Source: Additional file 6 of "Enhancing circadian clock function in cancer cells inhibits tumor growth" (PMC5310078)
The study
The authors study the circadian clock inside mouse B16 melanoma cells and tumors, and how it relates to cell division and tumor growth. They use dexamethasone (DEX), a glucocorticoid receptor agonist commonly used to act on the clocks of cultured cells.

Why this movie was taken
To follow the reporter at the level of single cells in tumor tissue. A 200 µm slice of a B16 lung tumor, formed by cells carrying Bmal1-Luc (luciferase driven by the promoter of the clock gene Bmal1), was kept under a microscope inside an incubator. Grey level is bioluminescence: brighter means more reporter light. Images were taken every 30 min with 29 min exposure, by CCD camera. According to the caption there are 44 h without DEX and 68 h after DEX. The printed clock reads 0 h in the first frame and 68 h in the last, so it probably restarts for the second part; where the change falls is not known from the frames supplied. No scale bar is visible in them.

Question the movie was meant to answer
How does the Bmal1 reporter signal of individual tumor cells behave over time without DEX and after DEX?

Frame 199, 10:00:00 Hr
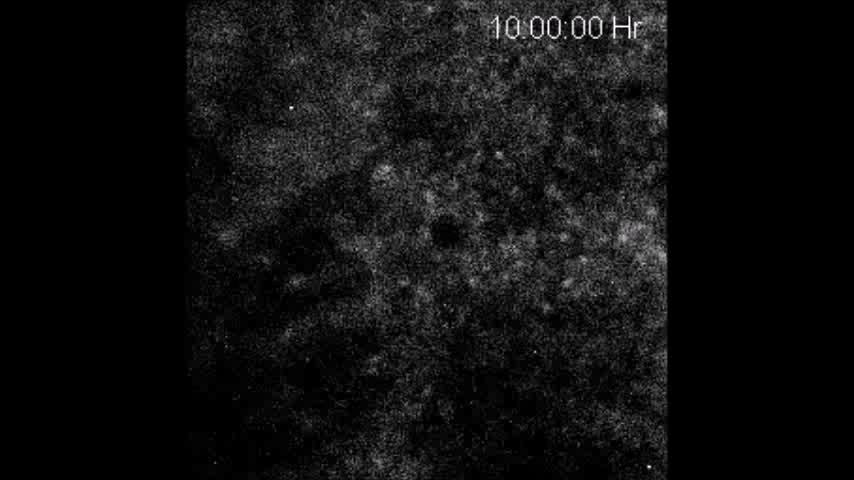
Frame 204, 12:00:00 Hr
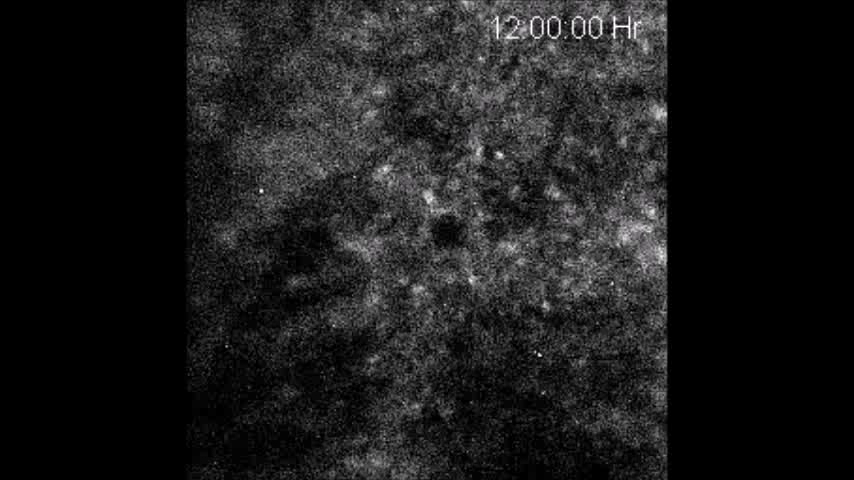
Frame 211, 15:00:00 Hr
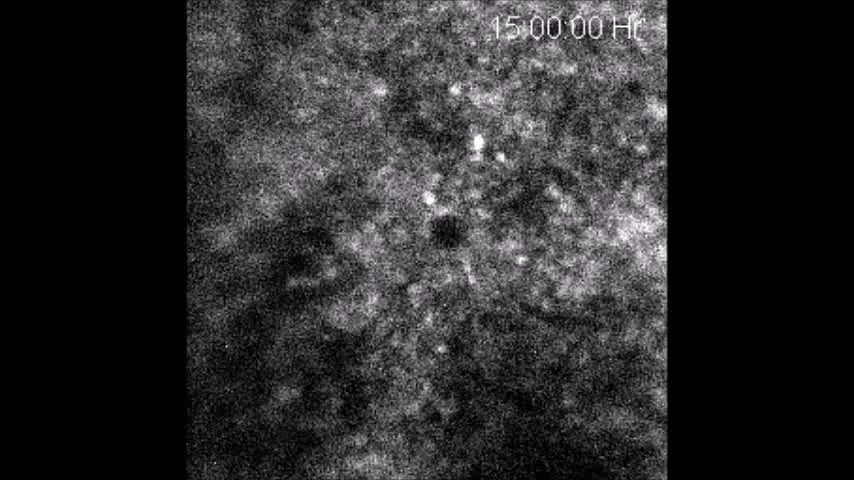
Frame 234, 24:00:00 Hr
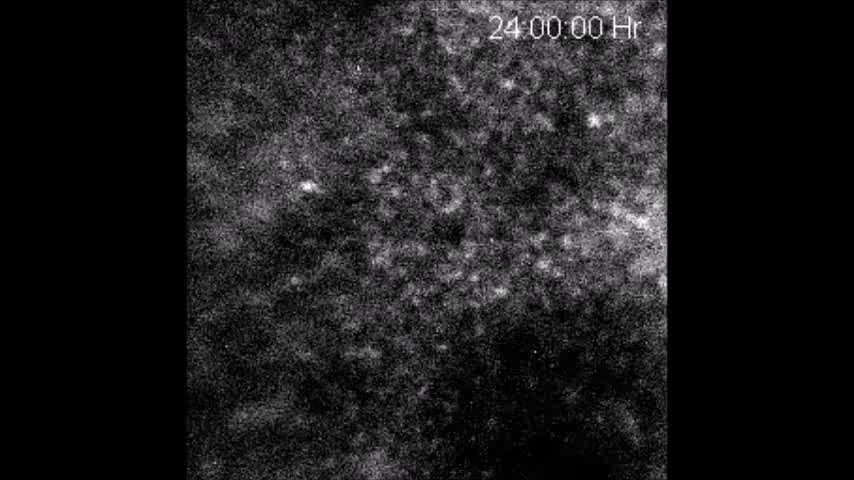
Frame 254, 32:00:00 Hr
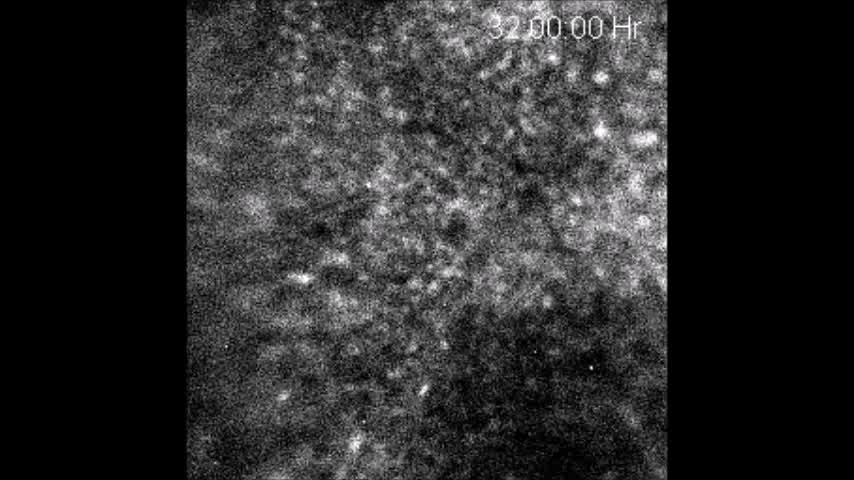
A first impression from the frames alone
One tissue site lights up in three successive DEX windows: a candidate for a repeated single-site rhythm. A small source is visible at 7 h. By 14-15 h it forms a short bar inside a dim surround. It is much less distinct at 18-25 h and bright at 29-39 h. Weaker emission occurs at or near the same place at 50-62 h. The bright windows are separated by roughly a day. The notes describe whole-slice cycles and single rises, but no single site that returns this often. If the cell is the same, this would be direct evidence of sustained cycling in one tumor cell or a tiny clone. Neighbors also become bright at 42-47 h, and the late position is slightly shifted, so cell identity is inference.

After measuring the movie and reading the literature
A flickering tumor spot is probably several sources
A small tumor spot that seemed to light up three times, a day apart, actually stayed lit through the first gap, was at least two neighboring light sources around its brightest time, and shifted with the tissue before a faint last glow, so it does not show one cell cycling three times.

What cannot be tested comes first: the movie has no nuclear marker and only 8-bit images, so nothing here proves that any light source is one cell. One site in one slice was examined.

The finding says a small place in a DEX-treated B16 tumor slice lights up three times about a day apart, perhaps as one cycling cell. The source is real: it appears near 4 h and moves with the tissue while hot pixels stay fixed. Its raw light peaks at 18, 38 and 59 h. But 278 of 323 tissue tiles have three peaks, with medians near 17, 35 and 58 h, and 78% of 500 random places do likewise. Three raw returns say little about this site.

Followed with local background subtracted, the spot gives 61 at 12-17 h, 55-63 at 20-25 h and 120-134 at 29-39 h. There is almost no first trough; the apparent fading is mostly brighter surroundings. The large second rise is genuine (99th percentile of 293 spots), though partly saturated. Later light is positive but weak when followed, and negative only at the fixed place. A three-window rule passed by 20-29 of 245 other followed spots fails here in 9 of 9 followed tests; with a late trough it passes in 1 of 9.

Two sources fit better than one in 21 of 31 frames at 29-42 h and in 8 of 11 at 8-17 h, but in only 48 of 99 overall; one source is preferred in 11 of 20 late frames. Such doublets are common (18 of 70 control spots). The fitted left source climbs steadily to about 39 h, while the right is brightest near 34 h. Trackers merge at 33-42 h. The tissue moves up by about 8 px, but the late spot sits about 15 px higher, so late identity is weak.

Best reading: at least two neighboring sources on top of the slice-wide DEX cycle (about 80%); one cell cycling three times is about 6%. Cell number, division and cause are untested.

The paper states that single cells in this slice oscillate after DEX and shows snapshots to 48 h, but plots single-cell traces only for cultured cells. The nearest outside papers opened cover heart explants (PMC4961434) and fibroblasts (PMC3315561). Little is left as new: the timing of one incompletely resolved pair.

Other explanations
1. One cell with three circadian cycles (about 6%). For: a spot can be linked from 4 to 63 h; fixed-place background-subtracted peaks at 15 and 38 h are 23 h apart; one late-seeded track passes one of two three-window rules at one of three settings, i.e. 1 of 18 seed, rule and setting combinations. Against: 17 of 18 fail; no first trough when followed; tracks merge at 33-42 h; 15 px late offset against 8 px of measured flow.
2. A division or two-cell clone at 26-29 h (about 10%, compatible with the best explanation). For: right blob emerges beside the left. Against: two sources are already favored in 8 of 11 frames at 8-17 h.
3. Right source alone cycling (about 20% that it is one cell, compatible). For: 16 h peak, 22 h trough, 36 h peak. Against: next rise at 46 h, and two sources not resolved in 11 of 13 frames at 17-24 h.
4. One irregular elongated cell (about 11%). For: 18 of 70 control spots also fit as two; one source favored late. Against: the two ends have different time courses.
5. Display or detector artefact (about 3%). Against: the blob moves with the tissue while a hot pixel stays fixed and stable.
6. About 12 h rhythm in the left half (about 2%): box peaks at 15, 27, 38, 48, 60 h are not reproduced by the two-source fit, which rises smoothly to 39 h.

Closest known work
Nearest: PMC5310078 (opened), the source: same cells, treatment and movie, general single-cell oscillation claimed, this site not followed. Left as new: only the timing of one unresolved doublet, too weak to stand alone.
PMC4961434 (opened): PER2::LUC heart explants, single-cell rhythms initially synchronized, single cells hard to identify in the explant. Differs: heart, no DEX.
PMC3315561 (opened): six-week single-fibroblast PER2::LUC, all 80 rhythmic, amplitude varies 37%; short records mislead. Differs: dissociated normal cells.
PMC11436007 (abstract opening only): imaging single-cell oscillations in explants.

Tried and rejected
Fixed-ellipse trace; five-seed tracking, which cannot settle identity because all tracks merge; kymographs, hot-pixel and saturation checks; half traces and block correlation; tile map as positive control; random-place null; one- versus two-source fits with 70 control spots; three-window rule on followed spots.
The rule is not blind: it passes 8 of 293 fixed spots and 20-29 of 245 followed spots (17-21 with a late trough). The site fails the first rule in 10 of 10 tests (fixed place plus three seeds at three settings) and passes the late-trough rule in 1 of 9. Period fitting was rejected: too few cycles and uncertain identity.
Withdrawn from my first draft: that the third window has no positive signal (true only at the fixed place) and that the left half has a separate 27 h peak (seen in boxes, not in the fits).

